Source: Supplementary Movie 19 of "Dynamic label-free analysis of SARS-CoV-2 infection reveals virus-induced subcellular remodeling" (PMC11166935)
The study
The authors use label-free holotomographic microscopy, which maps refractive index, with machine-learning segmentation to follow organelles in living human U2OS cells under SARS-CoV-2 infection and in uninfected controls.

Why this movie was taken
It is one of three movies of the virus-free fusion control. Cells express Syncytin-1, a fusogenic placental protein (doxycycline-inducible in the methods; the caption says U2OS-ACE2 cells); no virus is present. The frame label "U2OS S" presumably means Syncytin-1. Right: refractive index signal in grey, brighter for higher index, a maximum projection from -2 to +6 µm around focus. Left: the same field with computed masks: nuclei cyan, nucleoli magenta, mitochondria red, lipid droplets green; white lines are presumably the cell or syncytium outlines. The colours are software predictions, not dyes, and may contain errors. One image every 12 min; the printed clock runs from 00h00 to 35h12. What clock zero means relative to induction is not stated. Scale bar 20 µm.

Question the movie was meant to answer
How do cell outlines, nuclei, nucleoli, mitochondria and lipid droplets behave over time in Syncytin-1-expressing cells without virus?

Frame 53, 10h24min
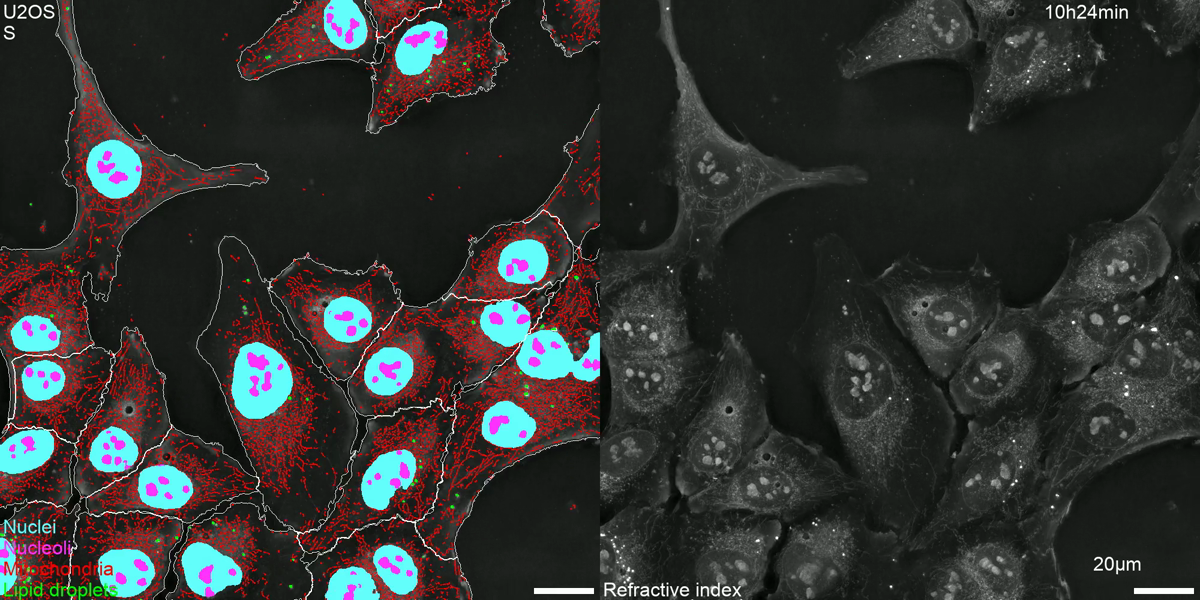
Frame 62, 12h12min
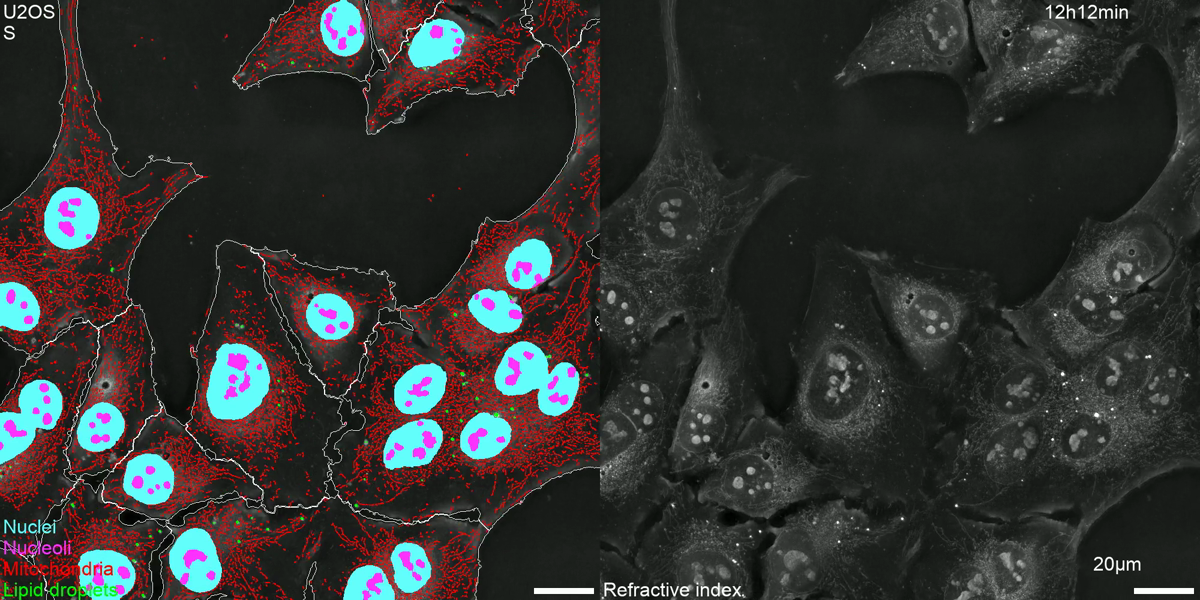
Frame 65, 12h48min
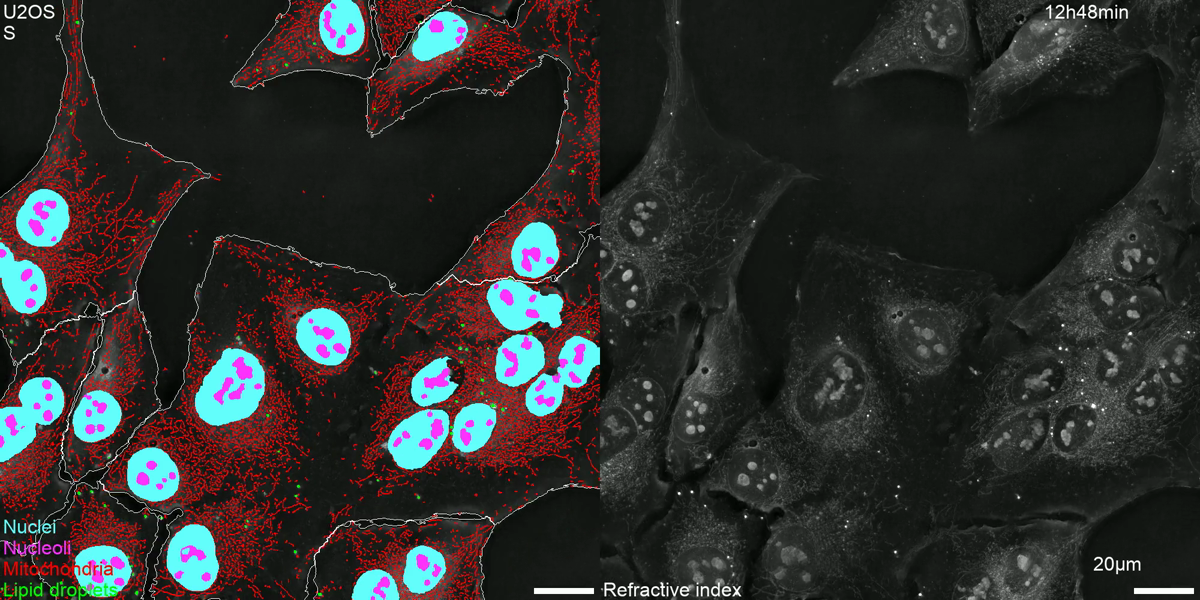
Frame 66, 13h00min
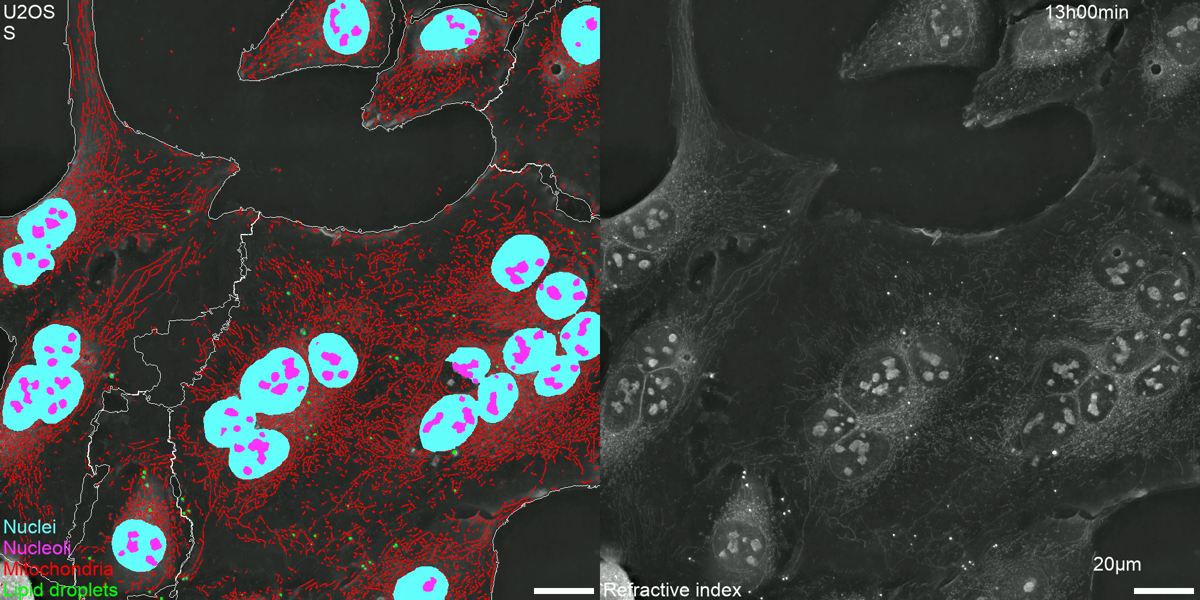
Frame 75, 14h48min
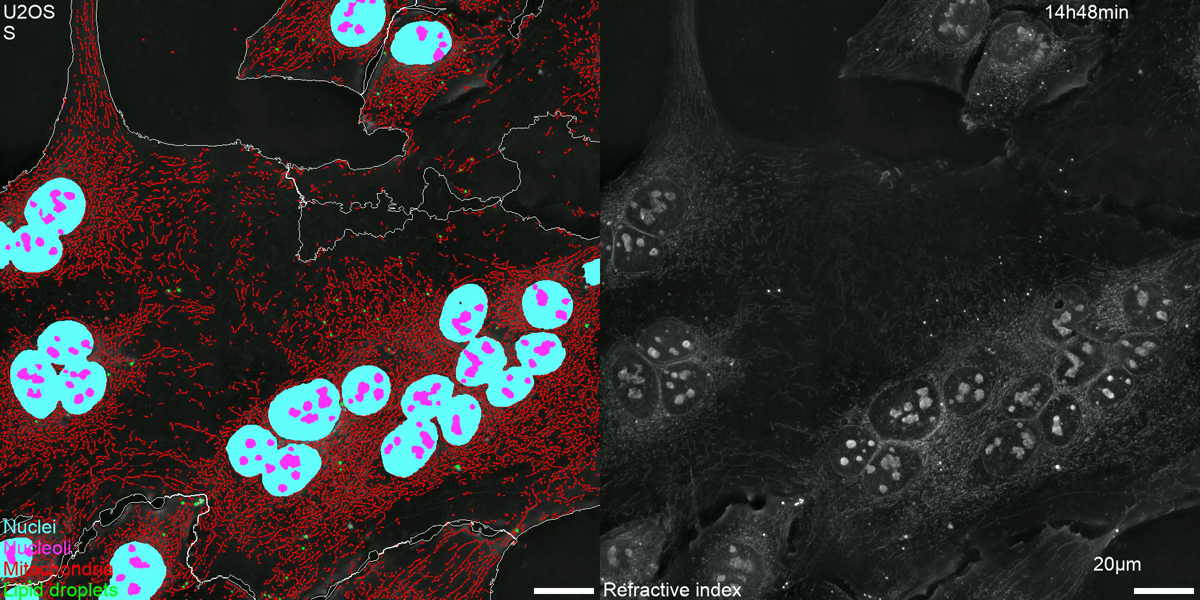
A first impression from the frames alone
Nuclei appear to keep their pre-fusion nucleolar pattern and relative size for about 20 h in shared cytoplasm. Seen: one nucleus with a few separate round nucleoli looks recognisable from about 10h24 through 12h48, 13h00, 19h12, 29h24 and 32h00, while nearby nuclei stay larger with lobed or elongated nucleoli. The round-nucleolus nuclei that can be followed come from cells that divided shortly before fusion. The large lobed ones, such as the big central nucleus and that of the upper spread cell, come from cells not seen to divide in the movie. Known: nucleolar form and nuclear size change through the cell cycle, and classic fusion work shows that cytoplasm can impose its state on nuclei. Inference: these nuclei may hold a nucleus-autonomous memory of cell-cycle position at fusion instead of converging. This goes beyond the summary's point that nucleolar forms differ, because it ties form to division history and persistence.

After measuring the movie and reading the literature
Fused nuclei mostly keep their own nucleolar form
In one virus-free fused giant cell, nuclei with round nucleoli (4 of 13 tracked) stayed round beside nuclei with lobed nucleoli (9 of 13) for about 22 hours of movie clock, but the movie cannot show that this records cell-cycle stage or that fusion causes it.

What is missing comes first. No unfused control could be tracked: the uninfected movie opened is too sparse, and the fast movie listed as uninfected is labelled Wuhan and shows a syncytium. The link to division history could not be tested in the other fields. Relative nuclear size could not be measured reliably, and one nucleus clearly grew. Nothing in the movie marks the cell cycle.

What is seen is narrower than the finding, but real. The nucleus singled out by the first reader can be followed from a mitosis near 08h30, through fusion, to the last frame. It keeps a few small, separate, round nucleoli while its neighbours keep lobed ones. Of 13 nuclei measured in this syncytium, 4 end near circularity 1.0 and 9 end between 0.48 and 0.82. Early rank after fusion predicts late rank (rho 0.75, n=13), also without the four round nuclei (0.78, n=9), though one of two segmenters then gives only p=0.058. The spread does not shrink (SD 0.166 to 0.170). So shape does not converge here. Three hand-picked nuclei in the two other Syncytin-1 movies also keep their form for 11-17 h.

Persistence across fusion itself is weaker. Shape at frame 64 predicts late shape (0.78, n=12), but without the four round nuclei this is 0.43 (n=8, p=0.29). All three Syncytin-1 movies also jump at frames 65-66, probably an unlogged pause, so identity at 13h00 is matched rather than tracked and times are minima.

The cell-cycle memory is an inference with evidence on both sides. All 4 round nuclei divided shortly before fusion, but they come from only two mitoses. Three mitoses a few hours earlier gave mostly irregular nucleoli by 11-12 h, once clearly before fusion. Two nuclei born at about 20h00 beside the array, at least one in a separate cell, also stay round. Late birth, lineage, ploidy, or low Ki-67, whose loss rounds nucleoli (PMC13144362), would serve as well.

The paper pools nuclei and calls nucleoli unaltered. Fig. 3B pictures round beside lobed without comment, and the supplement adds nothing on it. The nearest paper opened, PMC6879204, follows nucleoli by cell-cycle age without fusion. What is left as new is a small observation: single nuclei keep nucleolar form in a shared cytoplasm, in one syncytium measured and three nuclei elsewhere.

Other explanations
1. Fusion arrests post-mitotic nucleolar maturation. For: 4 nuclei from two mitoses stay round, whereas some daughters of earlier mitoses became irregular while still single. Against: U and V stay round beside the array. About 0.2.
2. Late birth rather than fusion (lower proliferation, Ki-67 or rDNA activity, time in doxycycline). For: U, V; Ki-67 loss rounds nucleoli (PMC13144362). Against: no marker. About 0.35 as contributor.
3. Lineage or ploidy. For: C is larger (364-384 µm²) than D or M (about 200-216) where outlines are good. Against: E is small and lobed; a large nucleus in Movie 17 has one small round nucleolus. About 0.4 as contributor.
4. Identity swap at 13h00. For: discontinuity. Against for A: position and pattern agree; tracking is continuous afterwards. About 0.05 for A, higher for M, O and B.
5. Projection or focus artefact. Against: both shapes coexist in the same frames. About 0.03.
6. Convergence in shared cytoplasm. Against: SD 0.166 to 0.170. Not seen for shape in this syncytium; not excluded for size.
Contributor values overlap and do not sum to one.

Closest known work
Nearest opened: PMC6879204: in live human cells nucleolar number falls and mean area rises through the cell cycle, and chromatin affects shape. Same: nucleus-intrinsic, age-dependent nucleoli. Left as new: following nucleolar form of single nuclei before and after cell fusion, side by side in one cytoplasm.
PMC13144362 (opened): Ki-67 depletion rounds nucleoli with little effect on size or number; no fusion in the passages read.
PMC11326701 (opened): spike syncytia become p21 and SA-beta-gal positive; other fusogen and cells, no nucleolar comparison found.
PMC7733460, PMC7732842 (abstracts): transcriptional differences between nuclei of one myofibre; same kind, other readout.
PMC3605571 (abstract): ES-somatic heterokaryons, where one partner induces DNA synthesis in the other nucleus; the cytoplasm-dominant case.

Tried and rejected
Template tracking alone: drifted for M and lost J/K, so key frames were re-seeded by hand. Nuclear area by watershed and by polar boundary: both failed often in packed clusters; no area statistic claimed. Nucleolar count: threshold-dependent, not used. 'Recently divided = round, not seen to divide = lobed' as a rule: rejected, since earlier-born daughters are mostly not round. Pre-fusion to late correlation as a general rule: not supported without the four round nuclei. Controls in Movie 1 (too sparse) and Movie 20 (labelled Wuhan, syncytium visible) could not be used. Lineages in Movie 17 could not be resolved across the cluster.

